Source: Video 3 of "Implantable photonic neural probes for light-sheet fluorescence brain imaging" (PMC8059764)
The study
The authors build silicon probes with thin implantable shanks that emit sheets of 488 nm light inside tissue. They test them in fluorescein, with beads in agarose, and in fixed, in vitro and in vivo mouse brain, often comparing with ordinary epi-illumination through the same microscope.

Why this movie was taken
It tests the probe in tissue with densely labelled cells. The sample is a living 450 µm sagittal slice, mainly cerebellum, from a wild-type C57BL/6 mouse aged 30 to 60 days, bath-loaded with the green calcium dye Cal-520 AM (brighter when calcium rises). Labelled cells are probably a mix of neurons and glia. 4-aminopyridine is in the perfusion fluid to make neurons hyperexcitable. Light comes from one sheet (Sheet 10, Probe 2, two shanks), less than 50 µm below the slice surface. Single grayscale fluorescence view from above, 10× objective, 100 ms exposures, played in real time. No clock, labels or scale bar in the frames.

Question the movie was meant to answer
With light-sheet illumination from the probe, can individual cells be seen, and does their fluorescence change over time?

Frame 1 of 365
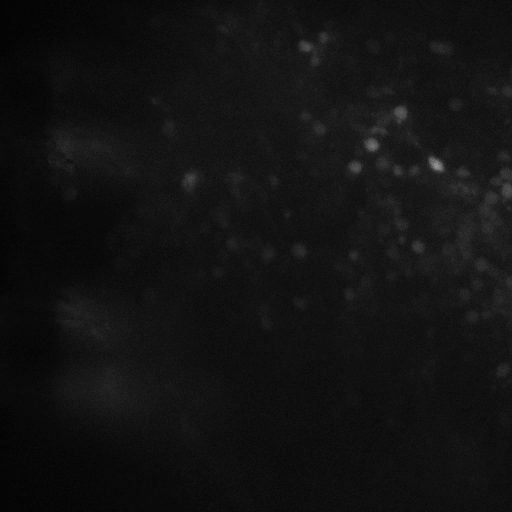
This living cerebellar slice holds neurons and glia that keep resting cytosolic calcium very low, using pumps and exchangers, and let it rise when channels open or internal stores release. Cal-520 AM crosses membranes, and intracellular esterases trap it, so each loaded soma reports its own calcium. Normally, voltage-gated potassium channels end each spike quickly and limit firing. 4-aminopyridine blocks many of them, so spikes broaden, transmitter release grows, and more calcium should enter neurons through voltage-gated channels; glia may respond secondarily to released transmitter. The experiment asks whether such changes can be followed cell by cell within a thin lit layer.

At the start, dozens of separate somata are already resolved, mostly round and compact, crowding together in the tissue farther from the shanks. Most are dim, a few are clearly brighter, and one spindle-shaped cell is brightest, with a faint strand, possibly a process, pointing from one end. That cell may have raised calcium, but heavier dye loading, poor health or a better position in the sheet would look the same in a single frame. Shape alone does not separate neurons from glia. The hazy patches near the shanks probably reflect intense local illumination rather than active cells. Only change over time can reveal activity.

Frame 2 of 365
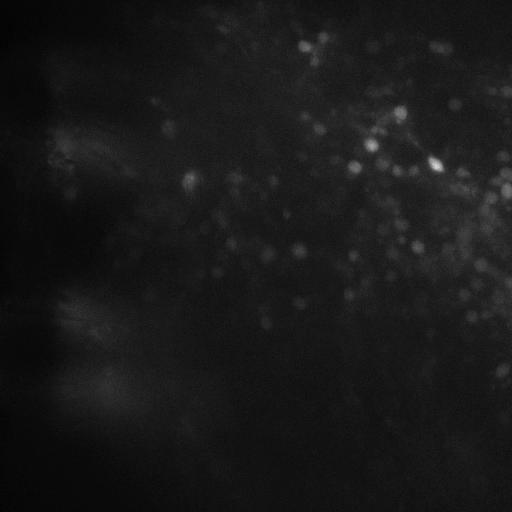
One cell has probably let calcium in already. A small soma beside the bright round cells, on their side away from the spindle-shaped cell, is lost in the background in the first frame and visible in this one, probably about a tenth of a second later, while the round soma next to it keeps its contrast. So fast a rise in one cell fits spikes opening voltage-gated calcium channels in a neuron, as 4-aminopyridine would favour. It stands apart from a lift of roughly a third that every soma shares with areas holding no resolvable cells. That shared lift is more likely a step in illumination or exposure, and it makes the first frame a poor baseline for judging activity.

The spindle-shaped cell stays brightest and keeps nearly the same lead over its neighbours, so its brightness still cannot be read as a calcium rise. The strand from its end is easier to see and runs toward a bright round soma, consistent with a dye-filled process, though contact between the two cells is not shown. The somata hold their positions, so later changes can be followed cell by cell.

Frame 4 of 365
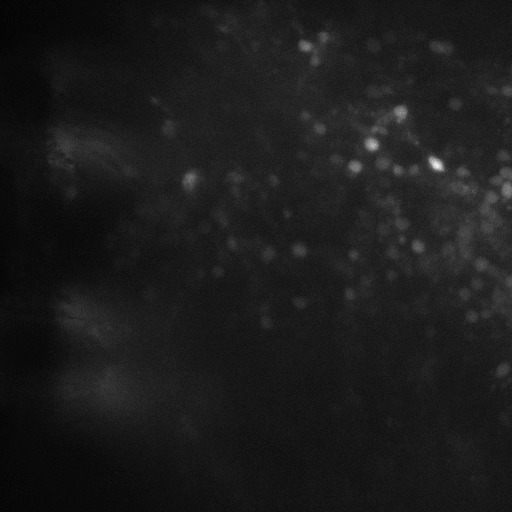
The soma that has just appeared is still gaining calcium, while another profile has started to lose it. Over what is probably 0.2 s, the newly visible soma brightens a little further against its steady round neighbour, as expected if firing continues or Cal-520 is still binding. The elongated profile lying among the bright round cells dims slightly against them, which may be the start of calcium clearance from a rise that preceded the recording. The spindle-shaped cell, its strand and the bright round somata hold almost the same ranking. A further lift shared by cells and dim tissue again fits changing illumination better than calcium entry.

In other neurons loaded with dyes like this one, a burst of spikes raises somatic calcium within tens of milliseconds, and pumps and exchangers take hundreds of milliseconds or longer to clear it. The new soma shows such a fast start. Single spikes might add too little calcium to the soma to show at this exposure, and glial calcium rises usually develop over seconds, so both could still be missed.

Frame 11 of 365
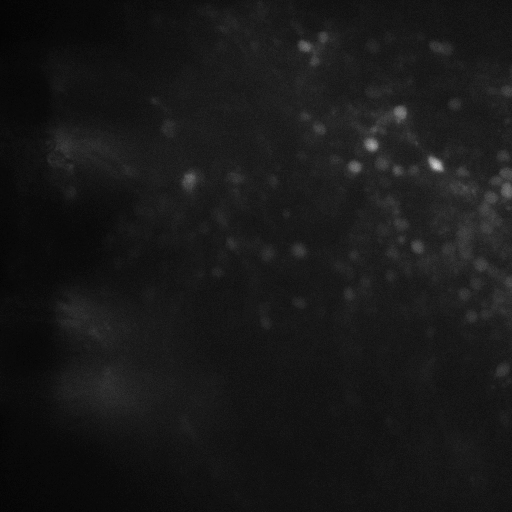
Several cells are clearing calcium that most of them took in before the recording began, so 4-aminopyridine has probably already set off bursts. Over about 0.7 s, the elongated profile among the bright round cells loses roughly 40% of its extra signal. The small soma beside the spindle-shaped cell, a fainter soma farther off, and a small soma at the near edge of the dense cluster decline by comparable amounts. The soma that appeared at frame 2 is also past its peak. Meanwhile the spindle-shaped cell and the bright round somata keep their ranking within a shared flicker that ends dimmer. That flicker therefore cannot explain losses confined to certain cells, and pumps and exchangers removing calcium fit better. The parallel decline could follow one shared burst, but similar clearance rates would look the same.

No further soma clearly rises. The spindle-shaped cell does not decay with the others, which makes it less likely that it was caught at the peak of a brief spike-driven transient. Sustained high calcium, heavy dye loading or a favourable position in the sheet all remain possible. Slow glial rises and weak single-spike signals could still be missed.

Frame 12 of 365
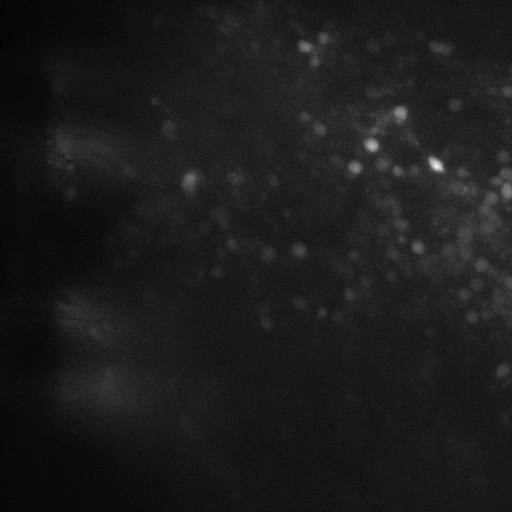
A cell has probably just let calcium in, in tissue well away from those now clearing it. A small round cell in the sparser tissue between the shanks and the dense cluster, beside a dim soma that barely changes, goes from lost in the background to clearly visible within one frame, probably about 0.1 s. A fainter round patch next to it emerges in the same frame, perhaps a second cell. Most other somata brighten only slightly and together, as in the earlier flicker, which cannot explain a cell appearing while its neighbours keep their ranking.

So fast a rise fits a spike or burst opening voltage-gated calcium channels in a neuron, plausibly prolonged by 4-aminopyridine; glial rises are usually slower. The shared onset of the two profiles could mean one input reaching both, one cell with a process, or chance. A small shift of the light sheet is less likely, since nearby somata stay equally visible. The cell's earlier invisibility suggests low resting calcium, where Cal-520 is dim.

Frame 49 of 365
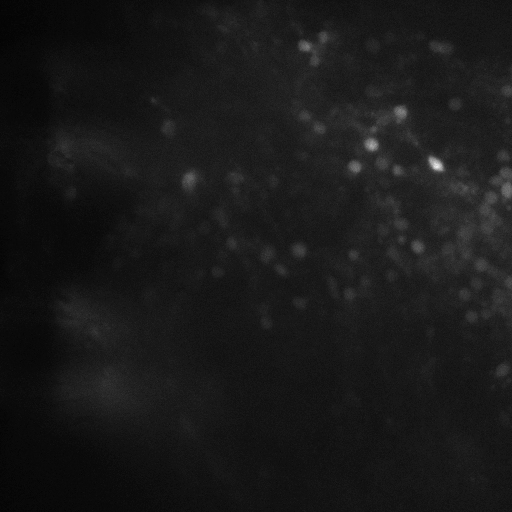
The cell that let calcium in at frame 12 clears it, and other cells take their turn. Its soma loses half the added signal in about 1.1 s and the fainter patch beside it in about 1.5 s, as pumps and exchangers remove calcium. In cultured cortical neurons with a comparable dye, spontaneous transients typically last about 0.3 s at half height, and strong ones come from spikes riding on plateau depolarizations (PMC11452489). The longer signals here may reflect prolonged bursts under 4-aminopyridine, slow clearance or dye buffering. The small soma beside the spindle-shaped cell and the elongated profile among its round neighbours finish the decline that began before the recording.

At 3.6 s, the small soma at the near edge of the dense cluster, which was also fading at the start, brightens again within two frames and a faint spot nearer the cluster rises with it. In the sparser tissue, one elongated profile emerges in two steps about a second apart and a small soma appears beside a steady one. Neighbouring somata barely change, so a shift in the sheet fits poorly. The timing is staggered overall, with a few sites rising together.

The spindle-shaped cell stays steadily bright, which favours heavy loading, its position in the sheet or sustained high calcium.

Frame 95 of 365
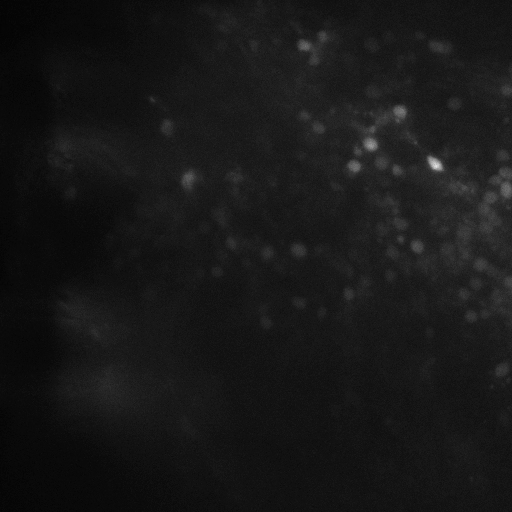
Calcium activity keeps passing between cells, and the cell that fired at frame 12 now fires again. The cluster-edge soma loses much of its calcium within about 0.8 s, and the elongated profile near it falls to about half by 1.6 s. That profile's slower clearance leaves a longer burst, slow extrusion or glia open.

Meanwhile a small soma at the edge of the field, away from the dense cluster, rises over about 0.3 s, stays raised for some 2 s and then fades. Another near the tissue's far edge rises at about 6.4 s and decays over the next 2 to 3 s. A small soma tucked among the bright round cells rises at about 5.1 s, clears, and rises again at about 7.9 s. It is not the soma that faded there earlier, which lies closer to the spindle-shaped cell. The frame 12 cell brightens at that same moment, 6.7 s after its first rise, and is already dimming by the end. Recovery followed by a second fast rise favours an excitable neuron over a damaged, leaking cell.

Most somata stay steady, so 4-aminopyridine is probably exciting scattered cells rather than recruiting the whole network. The spindle-shaped cell remains bright through about 9 s, again unlike a transient.

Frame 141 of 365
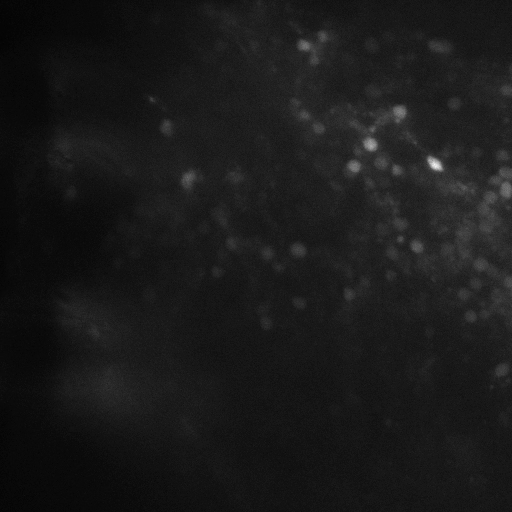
Five neurons have probably fired together around the spindle-shaped cell, the first clear group event. At about 11.5 s, several small somata just beyond and beside the spindle-shaped cell and one among its round neighbours go from faint or unseen to bright within 0.1 to 0.2 s. They stay raised for about a second or less, then fall to half between about 1 and 2 s after onset. A common onset that sharp fits shared synaptic drive or electrical coupling; in cerebellum, electrical synapses between molecular layer interneurons are known to mediate synchronized firing (PMC7524550). One event cannot separate these from chance, and the cells' types are unknown.

At nearly the same moment, an elongated profile in the sparser tissue brightens more slowly at one end, and its other end follows about 0.4 s later. This could be calcium spreading along a process or two cells lying end to end.

The small soma among the round neighbours stays raised for several seconds before sinking back, suggesting prolonged firing or slow clearance, with glia still possible. At about 13.2 s, a soma near the round cells and fainter spots in line with it rise together. Most neighbours hold steady, so recruitment remains local. The spindle-shaped cell remains bright through about 14 s.

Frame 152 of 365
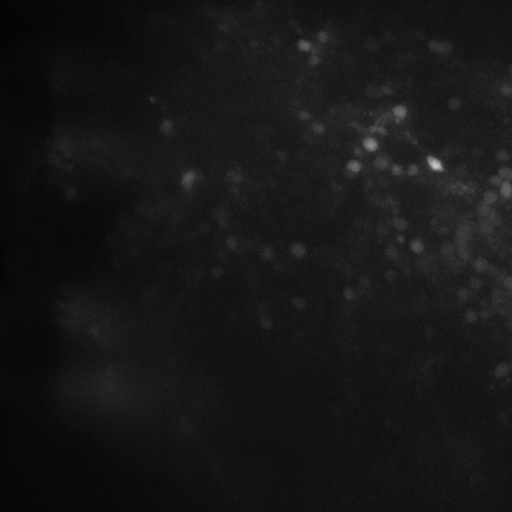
Three cells that were fading together when the recording began have just let calcium in together again. For most of this interval of about 1.1 s, the somata around the spindle-shaped cell hold steady. Then, between one frame and the next, a small round soma beside it, an elongated profile among its round neighbours and a fainter soma farther off all reach nearly full brightness. The surrounding tissue ends dimmer, so brighter illumination cannot explain the rise, and such speed favours spiking. These are not the cells that rose as a group 3.6 s earlier, so a second, separate set is involved. Their shared decline at the start and shared rise now strengthen the case for common synaptic drive, electrical coupling or parts of one cell over coincidence.

Within the dense cluster, a broad, blurred, elongated region brightens over roughly half a second and stays raised. It could be a larger neuron, glia or several overlapping cells. Meanwhile, two small somata outside the cluster fade, consistent with calcium clearance. Most cells remain unchanged, so any coordination is local.

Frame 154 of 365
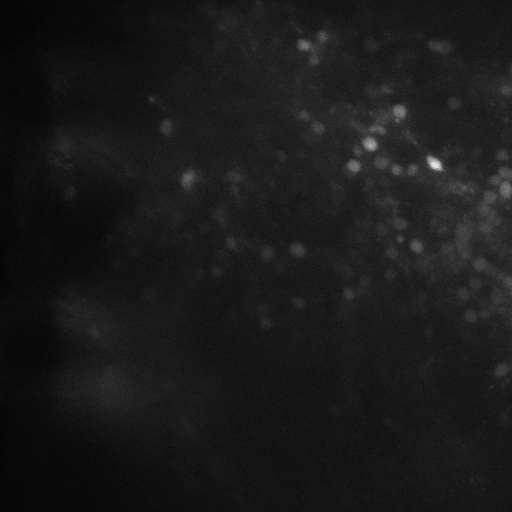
The cells that had just let calcium in are holding it, and no further soma clearly joins them over what is probably about 0.2 s. The small round soma beside the spindle-shaped cell and the elongated profile among its round neighbours stay visible in every frame, so their rise was not single-frame flicker. Their persistence fits spike-driven entry, because pumps and exchangers usually need hundreds of milliseconds or more to clear calcium and Cal-520 also releases it with a delay. Continued firing under 4-aminopyridine would look the same over so short a time.

The broad, blurred region in the dense cluster also stays raised without visibly spreading to adjacent somata, so there is still no sign of a wave passing between cells. Whether the paired cells now decay together or separately would be a better test of shared synaptic drive, though each cell's own clearance rate also matters.

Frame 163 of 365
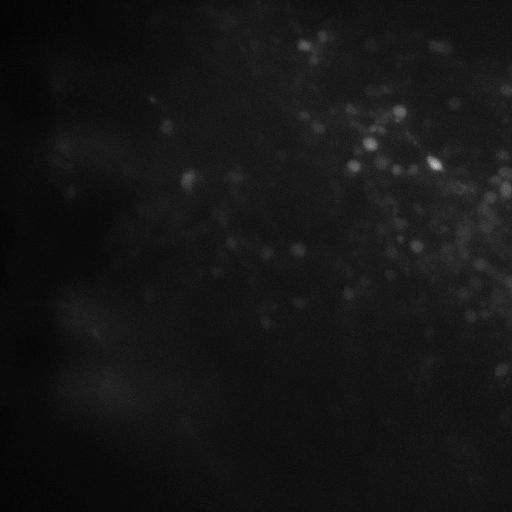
Three more cells take up calcium while the earlier trio starts to clear it. About 0.3 s into this interval of probably 0.9 s, a soma on the far side of the bright round cells, a fainter one beyond the strand of the spindle-shaped cell, and a small soma nearer the dense cluster all emerge within 0.1 to 0.2 s of each other, and they stay raised while the general light falls. So fast a start fits spiking. The near-common onset, 0.6 to 0.7 s after the trio, could mean delayed recruitment by those cells, a shared input of their own, or chance among many active cells.

The elongated profile and the small soma beside the spindle-shaped cell hold their level at first and then lose about a sixth of their added signal, relative to the steady soma next to them. Both remain clearly visible. The whole field ends dimmer, so only these relative losses count as calcium removal by pumps and exchangers. Their similar decline fits shared drive but does not prove it.

The broad region in the dense cluster also fades, so its rise was a passing event, with no wave visibly leaving it.

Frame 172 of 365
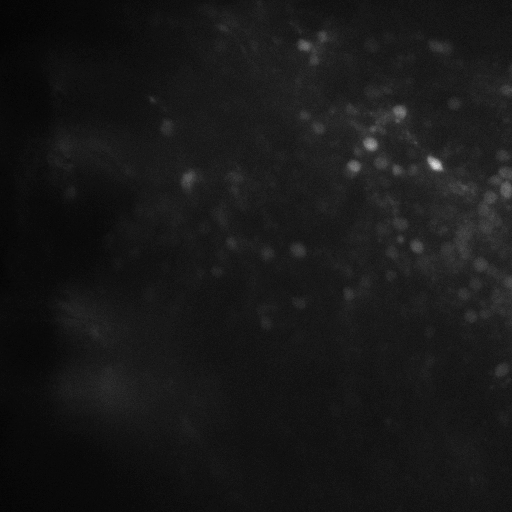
The cells around the spindle-shaped cell keep clearing calcium, and the local episode is winding down. Over probably 0.9 s, the small soma beside it sinks gradually while the steady soma next to it holds, and the elongated profile among the round neighbours weakens further, both passing half of their rise. The soma on the far side of the round neighbours fades as well. The surrounding light does not fall to match, so these are probably real losses, as pumps and exchangers outpace any remaining entry. The pair reaches half about 1.8 s after onset, against 1.1 s for the cell that fired at frame 12, which suggests that firing tailed off rather than stopping at once, although slow clearance or glia remain possible.

Far from this group, a small elongated profile near the edge of the tissue brightens, and a hazy profile in the sparser tissue many cell widths away rises within about 0.2 s of it. These two also rose together at about 15 s, so a repeated common input is possible. Near the strand of the spindle-shaped cell, one more soma emerges in the last 0.3 s or so. Most other somata stay steady, so activity has not spread through the network.

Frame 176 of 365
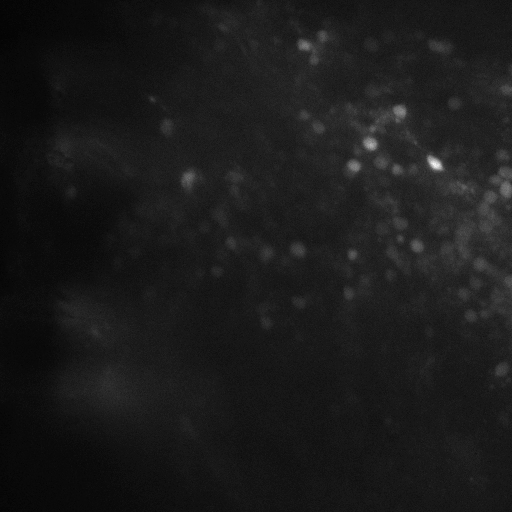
The small soma at the near edge of the dense cluster has probably fired again, after resting for about 12 s. It was fading when the recording began and rose at 3.6 s; now it goes from barely detectable to clearly visible within about 0.1 to 0.2 s and holds that level for the remaining 0.2 s, while the larger somata on either side keep their brightness. Such a fast onset fits a burst opening voltage-gated calcium channels, with slower clearance and dye unbinding keeping Cal-520 bright. Its low signal just before suggests low resting calcium.

Between this cell and the cluster, a faint profile beside a dim soma rises in the same frame, as it did at 3.6 s. That repeat makes chance less likely and fits a process of the same neuron or a second cell sharing its input.

The trio around the spindle-shaped cell does not rise again, so it was not recruited. The small profile near the tissue edge is still raised. Activity therefore looks scattered, but with linked sites inside it.

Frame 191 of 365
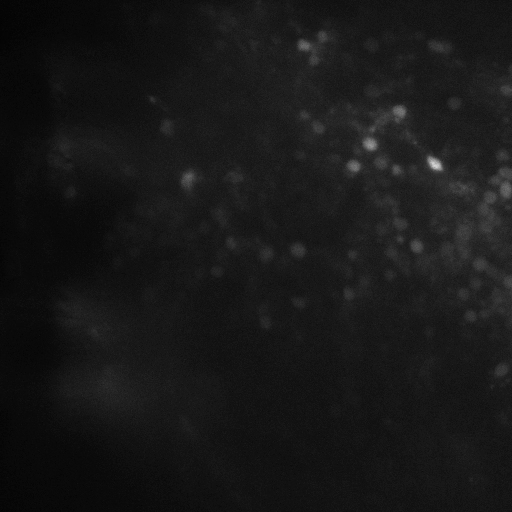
The small soma at the near edge of the dense cluster is clearing the calcium it took in. Its signal falls steadily, to half about 1.1 s after the last note, and about 40% of the rise remains at the end, while the larger somata on either side keep nearly the same brightness. A fall confined to this cell points to pumps and exchangers removing calcium after firing stopped. Its fast rise, brief hold and decay resemble the frame 12 event and make a neuronal burst more likely than a slow glial response. The faint profile beside it falls in step, as expected for a process of the same cell or a partner driven with it.

About 0.3 s into the interval, a faint soma emerges beside the round neighbours, on their side away from the spindle-shaped cell, and then slowly dims. It is at the place where a soma appeared at frame 2, so that cell has probably fired again. It is not the soma that joined the earlier episode, which lies elsewhere among the round cells.

The surrounding cells mostly hold steady, so the burst did not visibly recruit them.

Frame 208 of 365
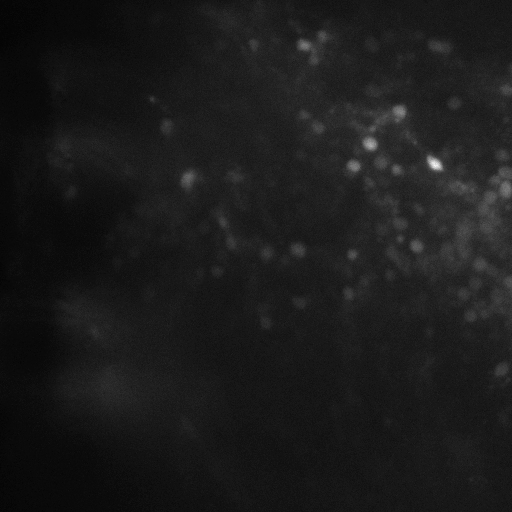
Calcium entry keeps starting in scattered cells, and several are firing repeatedly. Within about 0.3 s, a small soma near the tissue's far edge brightens as it did at about 6.4 s, and one end of the elongated profile in the sparser tissue lights up. The profile's other end follows about 0.8 s later. In its rise at 11.5 s the order was the reverse, so two excitable cells or compartments lying end to end are more likely than calcium always spreading one way along a single process.

About halfway through, two faint somata emerge within 0.2 s of each other below the spindle-shaped cell's round neighbours. Shared drive is possible, but so is coincidence.

At 20.3 s, the small soma at the near edge of the dense cluster, still not fully recovered, brightens within one to two frames while the larger somata beside it hold steady. It has fired again 2.9 s after its last burst, as a healthy neuron made hyperexcitable by 4-aminopyridine could, and the faint profile beside it rises too. In the last frames, several weak spots across part of the dense cluster brighten together. This could be one branching cell or a small group; no front is seen travelling between them.

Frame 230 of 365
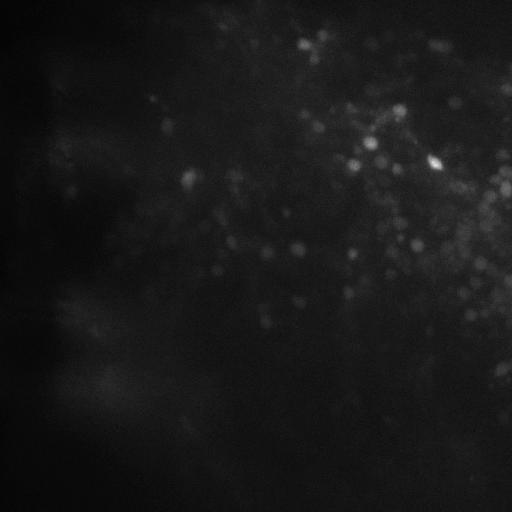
The small soma at the near edge of the dense cluster begins to clear its calcium and then fires again before finishing. Its signal falls steadily for about 1.7 s, to roughly a quarter of the rise, then jumps back within about 0.2 s at 22.6 s, although the surrounding field is slightly darker. Larger somata nearby do not rise with it. The repeated clearance and renewed entry strengthen the case for a hyperexcitable neuron with working pumps over a damaged, leaking cell. The faint profile that usually rises beside it barely responds this time, so the two are not rigidly locked.

Within 0.3 s of that burst, a soma beside the round neighbours, another near the spindle-shaped cell's strand, and a small soma in the sparser tissue that was fading at the start of the recording also brighten. The elongated profile in the sparser tissue and the soma near the far edge both fade. At 1.0 s into the interval, a soma on the far side of the round neighbours takes up calcium within two frames and stays raised; it is the one that joined the earlier episode. These mostly staggered changes, with a few near-common onsets, still favour local bursts over a network-wide discharge.

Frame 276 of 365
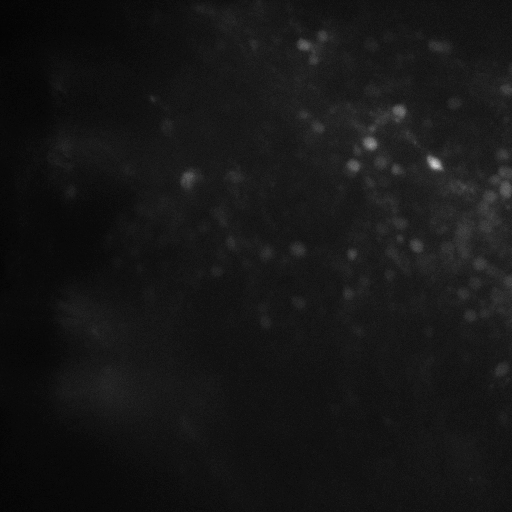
The small soma at the near edge of the dense cluster completes another cycle of calcium clearance and entry. It falls to half by about 1 s, is low by about 2.5 s, then jumps back within the last 0.5 s, together with the faint profile beside it, although the surrounding field is darker. The larger soma nearby does not rise with it. Its last four bursts are 2.9, 2.3 and 4.5 s apart, an irregular pattern that fits a neuron made hyperexcitable by 4-aminopyridine that recovers between bursts.

Other cells also return. The cell that fired at frame 12 rises for the third time at about 23.3 s. At about 24.1 s, a soma near the round cells and the fainter spots in line with it rise together, as they did at 3.3 and 13.2 s, so this set is probably one neuron with its processes or cells sharing an input. The soma near the far edge rises again at about 24.8 s, now with a second profile near the tissue edge. From about 2.5 s into the interval, a soma below the round neighbours brightens and stays raised with small further rises; it is one of the pair seen there earlier.

Most somata keep their ranking, so activity is still local. The spindle-shaped cell has stayed bright through about 27 s without a clear transient.

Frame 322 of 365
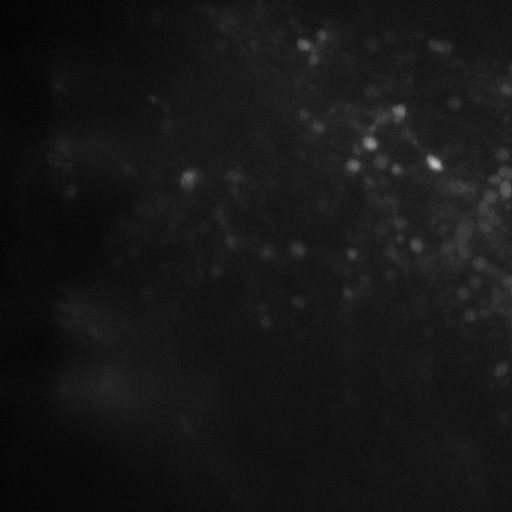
The small soma at the near edge of the dense cluster runs through one more round of calcium clearance and entry. It falls to half about 1 s into the interval, settles low from about 2 s, and jumps back about 0.3 s before the end while larger somata nearby hold steady. The faint profile beside it rises with it again. The gap since its last burst, 4.8 s, is close to the 4.5 s before it. Pacing by the cell's own membrane currents or by recurring synaptic input would both fit, with 4-aminopyridine making each burst easier to start.

In the sparser tissue, one end of the recurring elongated profile takes up calcium at about 30.6 s and has lost about half of it by the end, while its other end stays quiet, which supports two separately excitable cells or compartments. At about 31.4 s, the small profile near the tissue edge and the distant hazy profile in the sparser tissue rise together once more. The broad region in the dense cluster brightens in several weak steps. A dim soma closer to the shanks fades slowly, as glial calcium or a drifting illumination pattern could.

These groups do not rise together, so activity remains local, and the spindle-shaped cell still shows no transient.

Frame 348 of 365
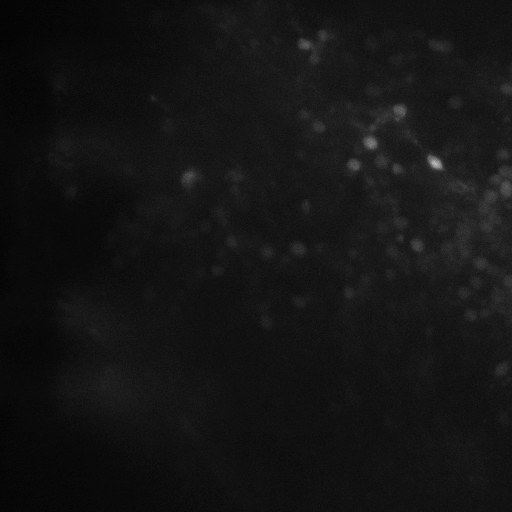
The small soma at the near edge of the dense cluster clears its calcium again. Between bursts its pumps and exchangers keep pace, so it falls to half by about 1 s and is low from about 1.7 s to the end, while the larger soma nearby holds its brightness. Unlike in the last two intervals, it has not reappeared by the end. That may only mean this window of about 2.6 s closes before the next burst, which fits the several-second spacing.

In the sparser tissue, a small oval soma takes up calcium at about 34.4 s, reaching most of its peak within about 0.2 s although the field is slightly darker. This cell has not been visibly active before and is not the elongated profile that recurred a few seconds ago, so cells are still being recruited late in the recording. Earlier in the interval, another small soma between it and the cluster-edge cell rises and then begins to fade. The small profile near the tissue edge and the distant hazy profile again rise within about 0.1 s of each other. All of this happens while the cluster-edge soma is quiet, so no common rhythm links them here. The spindle-shaped cell shows no transient.

